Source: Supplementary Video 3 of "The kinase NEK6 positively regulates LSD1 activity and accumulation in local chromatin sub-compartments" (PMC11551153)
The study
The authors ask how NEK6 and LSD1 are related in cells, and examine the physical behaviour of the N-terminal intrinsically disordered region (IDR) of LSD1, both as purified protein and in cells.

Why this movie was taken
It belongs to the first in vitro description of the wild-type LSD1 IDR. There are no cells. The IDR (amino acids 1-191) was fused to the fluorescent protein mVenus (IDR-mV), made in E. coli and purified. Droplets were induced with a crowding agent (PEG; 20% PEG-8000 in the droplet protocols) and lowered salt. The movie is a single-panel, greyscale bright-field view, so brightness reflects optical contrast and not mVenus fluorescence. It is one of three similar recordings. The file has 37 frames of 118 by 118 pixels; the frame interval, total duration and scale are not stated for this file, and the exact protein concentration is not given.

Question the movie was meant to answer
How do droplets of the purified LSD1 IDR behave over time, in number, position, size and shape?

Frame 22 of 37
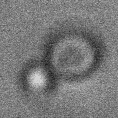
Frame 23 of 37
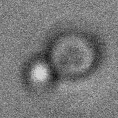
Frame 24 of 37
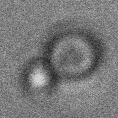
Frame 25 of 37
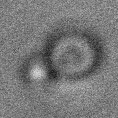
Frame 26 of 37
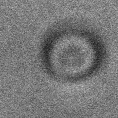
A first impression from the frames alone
The survivor hardly shifts toward the droplet it supposedly absorbed. Frames: the large droplet and the survivor share nearly the same centre. By eye, the outline widens on both sides, and any shift toward the lost droplet is a few percent of the pair's spacing at most. Knowledge: when two freely suspended droplets merge, internal capillary forces should leave the combined centre of volume roughly unchanged. Inference: even the modest widening (about 6%, roughly one-sixth of the final volume) predicts a shift of about one-sixth of the spacing, which should be visible. Three explanations remain: the large droplet wets or is pinned to the glass and drew the small one in; the small droplet held less protein than its rim suggests; or it left focus and the widening is optical. The notes used only the width, so this is an independent test of the fusion reading. It also bears on whether surface adhesion affected the event.

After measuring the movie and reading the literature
A held droplet grows in place on merging
In all three filmed mergers a wandering protein droplet is taken up by one that was already stationary and that grows nearly in place, most simply because it was held on the glass, although the glass contact itself was never imaged.

What could not be tested comes first. There is no side view, z-stack or bead fiducial, so contact with the glass is inferred. Stage movement or recentring cannot be excluded from the main crop itself.

The reader's observation holds in the one main-movie event. Between frames 25 and 26 the small droplet disappears and the large one widens by about 4.3% and stays wider. Its centre moves -0.21 +/- 0.06 px along a 39-41 px axis, and 0 of 5 masks show movement toward the lost droplet (-0.11 to -0.93 px). Injected shifts of 1-5 px are recovered, so the predicted 4.8 px would have been seen.

The likely cause is visible before contact. The small droplet steps 4.5 px per frame and the large one 0.2 px. In Video 1 the survivor is as still as its three in-focus neighbours; in Video 2 it is about as still as a noisier one. In both, a bright, haloed droplet wanders over the stationary one and merges. The survivor shifts less than volume weighting predicts in 3 of 3 events: none in Video 1 against about 4-8 px, and 0.2-2.3 px in Video 2, depending on method, against about 8.5-10.8 px. As a contrast, one fusion of two mobile NEK6 droplets in a cell put the merged centre between its parents; that is one event of another protein, with several px of jitter.

Some results weaken the reading. Free unequal bubbles merge nearer the larger parent, which lowers the main-movie prediction to about 1.4 px, so the siblings carry much of the argument. A 2.4% size step occurs at frames 4-5 without a merger and the small droplet fades before it vanishes, so an optical contribution is possible. My area gain, about 9%, is below the roughly 22% plotted in Fig. 3g. The rim advanced on the far side, so 'pinned' is too strong; 'held' fits.

The paper reports the area gain, and Fig. 3f shows the survivor in place, but the passages read do not discuss position. Settlement on mPEGylated glass is described for related assays, and incomplete passivation by such coatings is known. The finding is therefore real and ordinary: three fusions onto already stationary droplets. What remains new is the measurement, and a caution about turning area gain into volume.

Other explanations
1. Coalescence preference in free droplets (merged body nearer the larger parent, exponent about 5 in free bubbles; PMC4291580). FOR: lowers the main-movie prediction to about 1.4 px, so that movie alone is a weak test. AGAINST: 0 of 3 events fit well; Videos 1 and 2 should then shift 3.8-10.8 px; and it does not explain stationarity before contact. Sole cause: about 8%.
2. No fusion in the main movie: small droplet left focus, widening is optical. FOR: its peak fades over frames 22-25, a 2.4% scale step occurs without a merger (frames 4-5), and a reviewer doubted one droplet's identity. AGAINST: abrupt growth kept for 12 frames; 2 of 2 siblings show plain overlap and then larger growth. About 10% for the main movie.
3. Small droplet held less protein than its rim suggests: does not rescue the shift, because the prediction uses the survivor's growth. Matters only if growth is partly optical.
4. Stage movement or recentring cancelling the shift: would need about 5 px in one frame; not testable in the main crop. Video 1 neighbours drift under about 1 px in the whole movie; the Video 2 neighbour fit is noisier. About 2%.

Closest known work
Nearest: PMC11145189 (opened): condensates adhere to glass, mPEG/BSA often fails to prevent spreading, and immobilised condensates coalesce less. Same: surface-held condensates alter coalescence. Different: no measurement of where the merged droplet sits in the passages read.
PMC4291580 (opened): position of the merged microbubble versus parent sizes. Same question; different in being gas bubbles with no surface-held parent.
PMC8514506 (opened): condensate droplets fall, fuse and settle on a coverslip; no centre-shift measurement in the passages read.
PMC11551153 (source, opened): same events, area only.
Left as new: only the measured lack of centre shift in these 3 events. Searches cover titles and abstracts only.

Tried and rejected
Ring-minimum circle fits in the main movie: biased by several px by the halo. Fixed-pattern correlation for recentring: no usable peak. Paste-back control: vacuous, zero by construction. Intensity centroids in Video 2: contaminated by low contrast and the incomer. Bright-droplet step rms in Videos 1-2: contaminated by frames without the incomer, not used. Edge fits and registration disagree for Video 2 (2.3 versus 0.2-0.4 px); both reported. Strict contact-line pinning: rejected, the rim moves outward on the far side.

